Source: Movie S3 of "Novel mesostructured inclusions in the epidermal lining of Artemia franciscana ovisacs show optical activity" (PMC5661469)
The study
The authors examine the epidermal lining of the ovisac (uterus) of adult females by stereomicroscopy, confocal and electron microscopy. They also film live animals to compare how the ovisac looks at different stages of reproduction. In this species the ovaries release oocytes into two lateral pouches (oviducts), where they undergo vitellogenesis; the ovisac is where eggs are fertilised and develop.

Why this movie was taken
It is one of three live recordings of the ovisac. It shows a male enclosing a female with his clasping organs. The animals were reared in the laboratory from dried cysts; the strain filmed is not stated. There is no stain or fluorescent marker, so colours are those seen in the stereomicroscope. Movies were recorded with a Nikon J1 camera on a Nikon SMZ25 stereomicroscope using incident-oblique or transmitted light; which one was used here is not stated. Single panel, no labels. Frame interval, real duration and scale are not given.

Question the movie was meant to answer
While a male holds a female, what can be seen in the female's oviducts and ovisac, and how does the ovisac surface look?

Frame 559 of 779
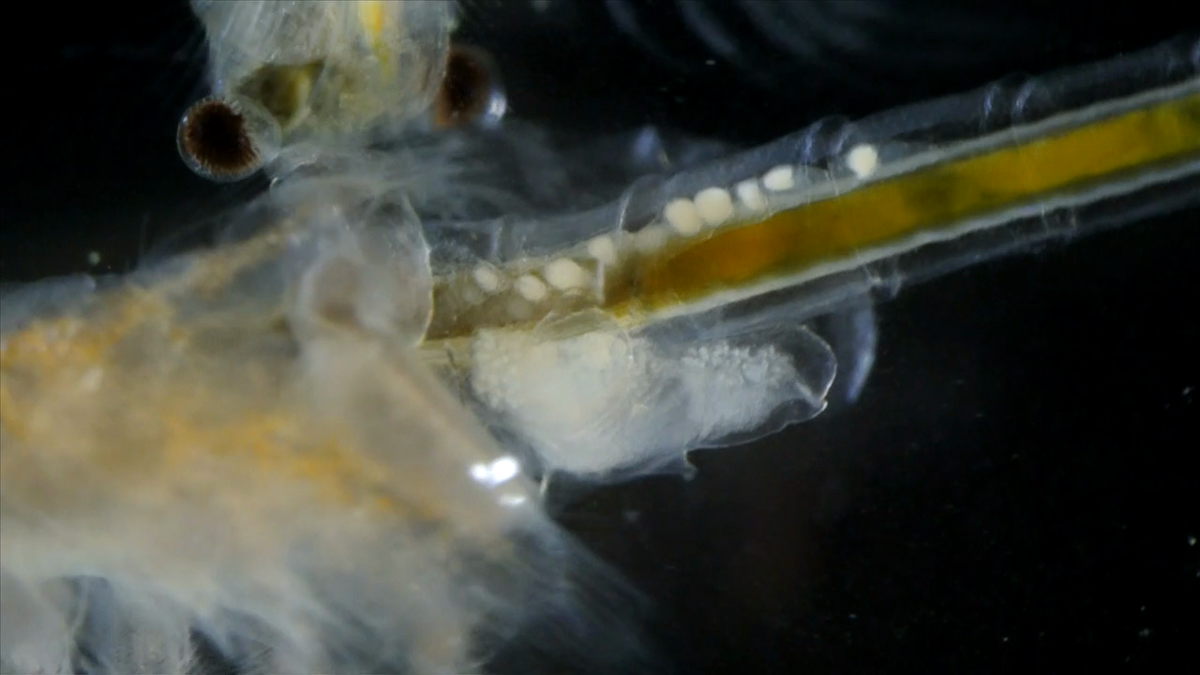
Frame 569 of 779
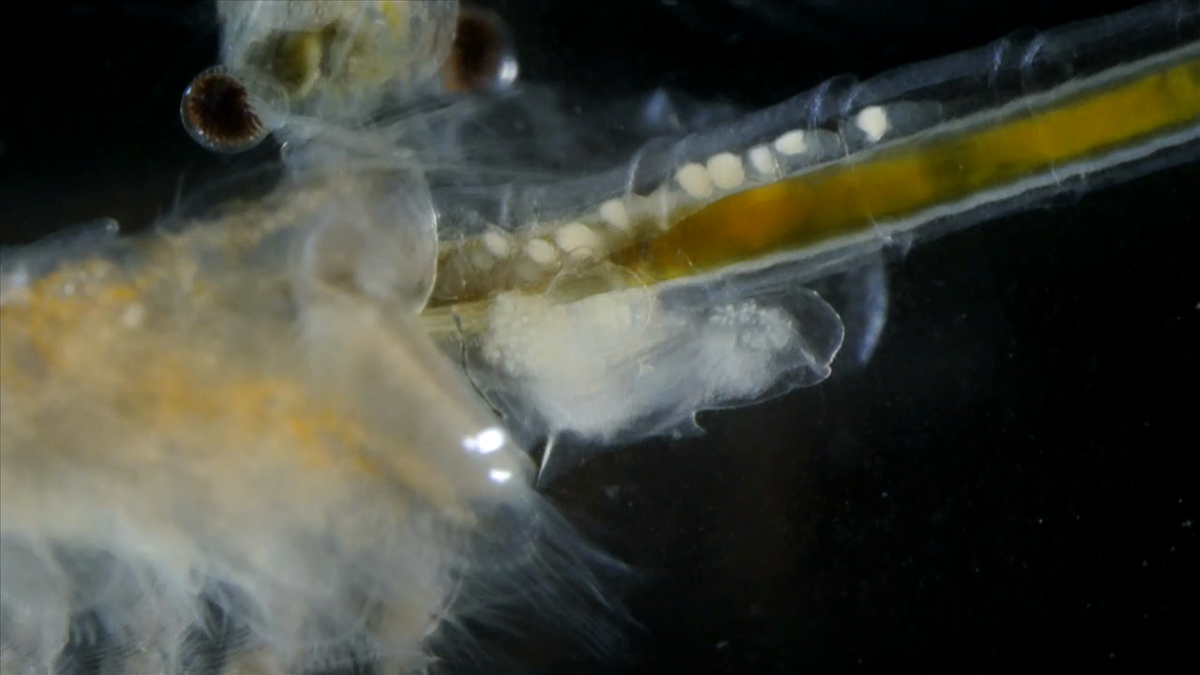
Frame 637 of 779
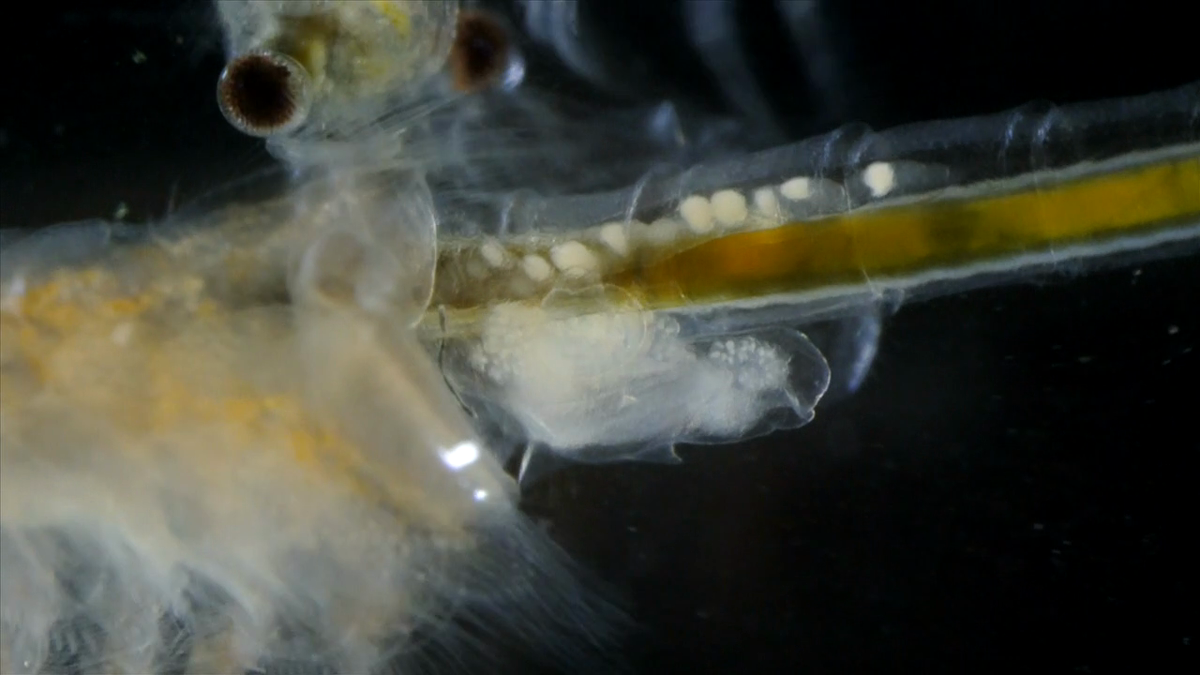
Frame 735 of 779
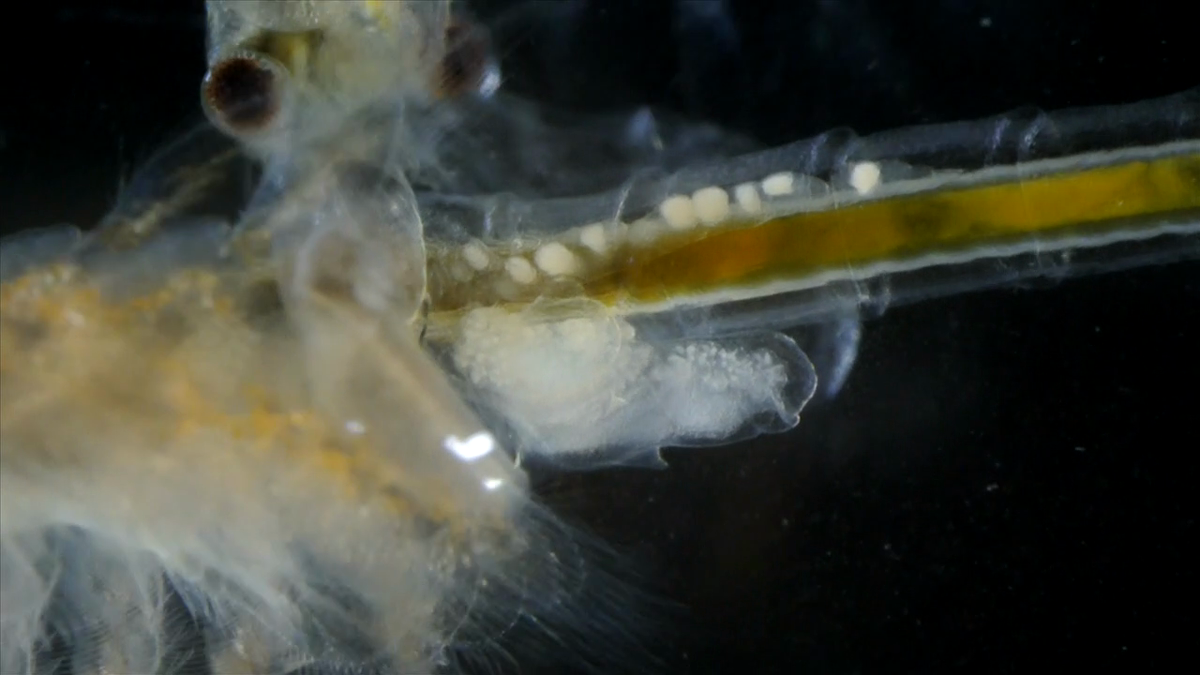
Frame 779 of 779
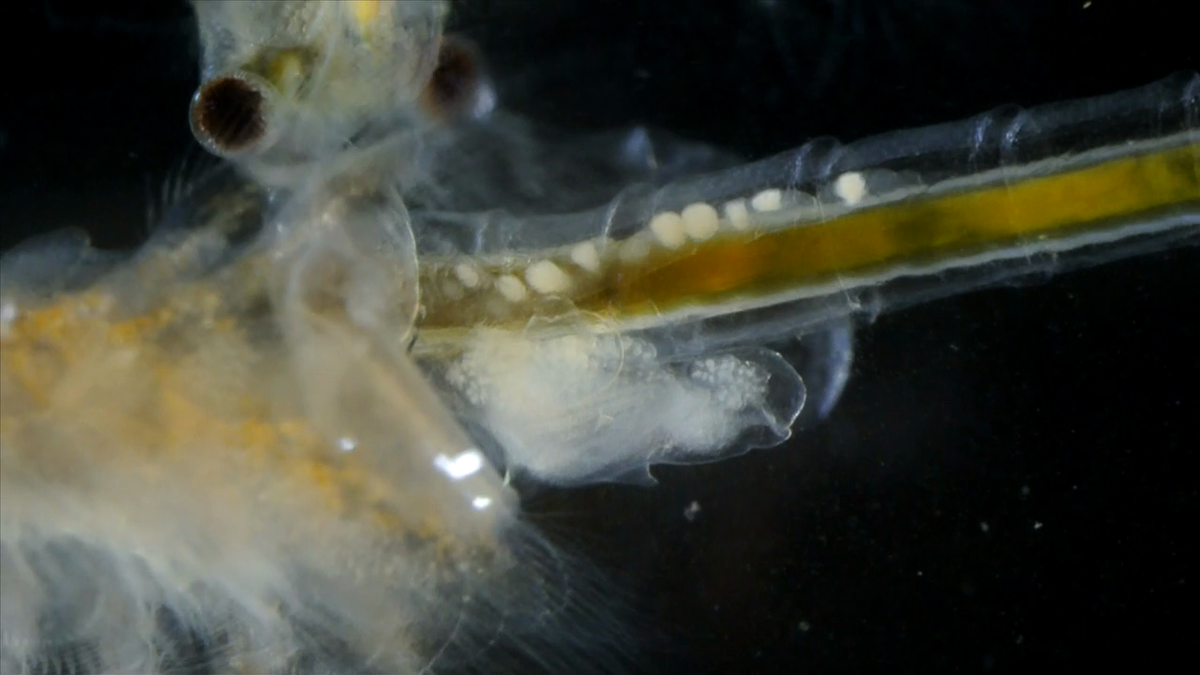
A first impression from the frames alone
One early ovisac contraction followed by a compensating pause, as if an unreset pacemaker kept time. Seen in frames: the tracked onsets (13, 69, 121, 179, 243, 311, 375, 441, 507, 569, 635, 689, 771) give intervals of 56, 52, 58, 64, 68, 64, 66, 66, 62, 66, 54 and 82 frames. The last two sum to 136, which is about two ordinary mid-movie intervals. The contraction at 689 therefore came early, and the next fell close to where it would have been expected anyway. Established knowledge: in hearts, an extra beat followed by a compensatory pause shows that the extra beat arose away from a pacemaker that was not reset. Inference: the ovisac may have a steady pacemaker, neural or muscular, plus a second route that can trigger contraction. The notes treated 54 and 82 only as variability. There is one instance, and onset timing is uncertain by a few frames.

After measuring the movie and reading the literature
One uneven pair of brood-pouch contraction intervals
In one clasped female brine shrimp the brood pouch squeezed 13 times, about every 63 video frames, and near the end one squeeze came early and the next late; this is real, but a single event in an already variable rhythm cannot show that a pacemaker kept time underneath.

The tests that would decide this cannot be run here: no contraction was evoked, there is only one early-then-late pair, and neither other movie gives usable onsets. The indirect test, negative correlation of successive intervals, came out against the claim.

What is seen is clear. After aligning each frame on oocytes in the oviduct, the rear gland cluster is thrown backwards about 30 pixels in a fast stroke and then slides forward, thirteen times in 779 frames. All 13 onsets agree with the first reader's to within 3 frames. After seven intervals averaging 65.2 (SD 2.0), the last two are 55.1 and 80.3. Against that run the stroke at 690.5 is 11 frames early and that at 770.8 is 4 frames later than an undisturbed schedule predicts. Raw frames confirm both. A file fault is unlikely, because a square-wave shift of the gut walls continues evenly through the same stretch.

The cardiac analogy needs an extra beat and a pacemaker that ignored it. Four of 12 intervals are 58 frames or shorter and only one was followed by a pause. Against all ten earlier intervals (62.2 ± 5.3) the early stroke is unremarkable, at 1.4 SD; only the pause stands out. Serial correlation is zero. In shuffles where the longest interval has a predecessor, 18% compensate as well. The supposed extra stroke has ordinary duration and high amplitude.

In favour, the last onset lies 4 frames from the non-reset prediction and 15 from simple reset, and a second movement, a snap of the rear glands, held 60-frame spacing across the odd pair. But that movement was irregular early and wanders relative to the stroke by more than 30 frames.

I looked for triggers. A trunk swing and a deep rebound precede the odd pair, but similar swings passed without effect, and deep rebounds were followed equally often by long intervals. The ovisac stroke is not significantly locked to the gut shift (p = 0.46), but their mean periods do not differ significantly either, so neither independence nor coupling is shown.

Independent rhythms in neighbouring reproductive organs are known in Drosophila (PMC1526757). The source paper uses this movie only for mating time and glitter; Figs 1 and 2 carry no timing.

Verdict: timing confirmed in one female; an unreset pacemaker is neither shown nor excluded, about 10% likely; ordinary variability is the best reading.

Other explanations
1. Compensatory pause of an unreset pacemaker (about 10%).
For: 1 of 1 late pair; the last onset is 4 frames from the short-baseline non-reset prediction and 15 from the reset one. A second movement, a rearward snap of the rear glands, kept 60-frame spacing across the anomaly (600, 660, 720; 2 of 2 intervals).
Against: 3 of 4 short intervals had no pause after them; long-baseline compensation is 11 frames off; with SD 5.3 per interval, 15 frames hardly separates reset from non-reset. The second movement was itself irregular early (spacings 94 and 78, then 58-67) and its lag to the next main stroke ranged from 18 to 51 frames, so it cannot stand in for the pacemaker.

2. Influence of the gut or trunk rhythm (about 15%).
For: onset-minus-gut-shift wanders from -29 to +19 frames and never completes a full cycle (phases confined to about 0.57 of a cycle), so weak coupling is not excluded. Mean periods, 63.2 and 60.6, do not differ significantly (t about 1.2, hand arithmetic).
Against: phase concentration R = 0.45, p = 0.46; no locking shown.

3. Video fault (about 1%). Against: even gut shift through frames 628-772.

4. Tracking error (about 2%). The oocyte landmarks are themselves shifted by up to 6 px with the gut cycle, but strokes are about 30 px and visible in raw frames.

5. Disturbance by the male's clasp or by repositioning: included in the best explanation, not testable.

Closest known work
PMC1526757 (opened by passages), nearest: Drosophila female tract. Same: reproductive organs filmed and traced by edge position; ovarioles, peritoneal sheath and spermatheca have endogenous rhythms, for the most part independent, and neighbouring organs move each other mechanically. Differs: insect, isolated tract; no early-beat or reset analysis in the passages read. What is left as new: a measured stroke rhythm for the ovisac in one live, clasped Artemia female, with one early-late pair.
PMC5661469 (source; opened by passages): same movie, motility not described.
PMC7889077 (not opened; abstract only): crab pyloric and gastric mill rhythms, coupled neural circuits; a loose parallel.
Searches on Artemia ovisac contraction, crustacean oviduct rhythms and invertebrate compensatory pauses found no direct match. The search covers open papers by title and abstract only, so older Artemia anatomy is not excluded.

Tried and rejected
- Frame-difference energy and PCA of the aligned ovisac: mixed with focus and limb motion.
- Rear-edge gradient tracker too noisy; 'rear glands' patch tracker slipped at about frame 243 and was not used.
- Gut-phase locking of onsets: not significant, p = 0.46.
- My own claim that ovisac and gut have different periods: withdrawn, t about 1.2 on 12 intervals each (hand arithmetic).
- Negative serial correlation of intervals: absent.
- Trunk swing and deep rebound as triggers: counter-cases found.
- Frame-drop explanation: rejected by the even gut shift.
- Movie S2 colour segmentation and alignment failed, so its silence counts for nothing.
- Oocyte displacement first looked like an oviduct contraction; both gut walls shift at the same times, so it is better read as a gut or trunk shift.

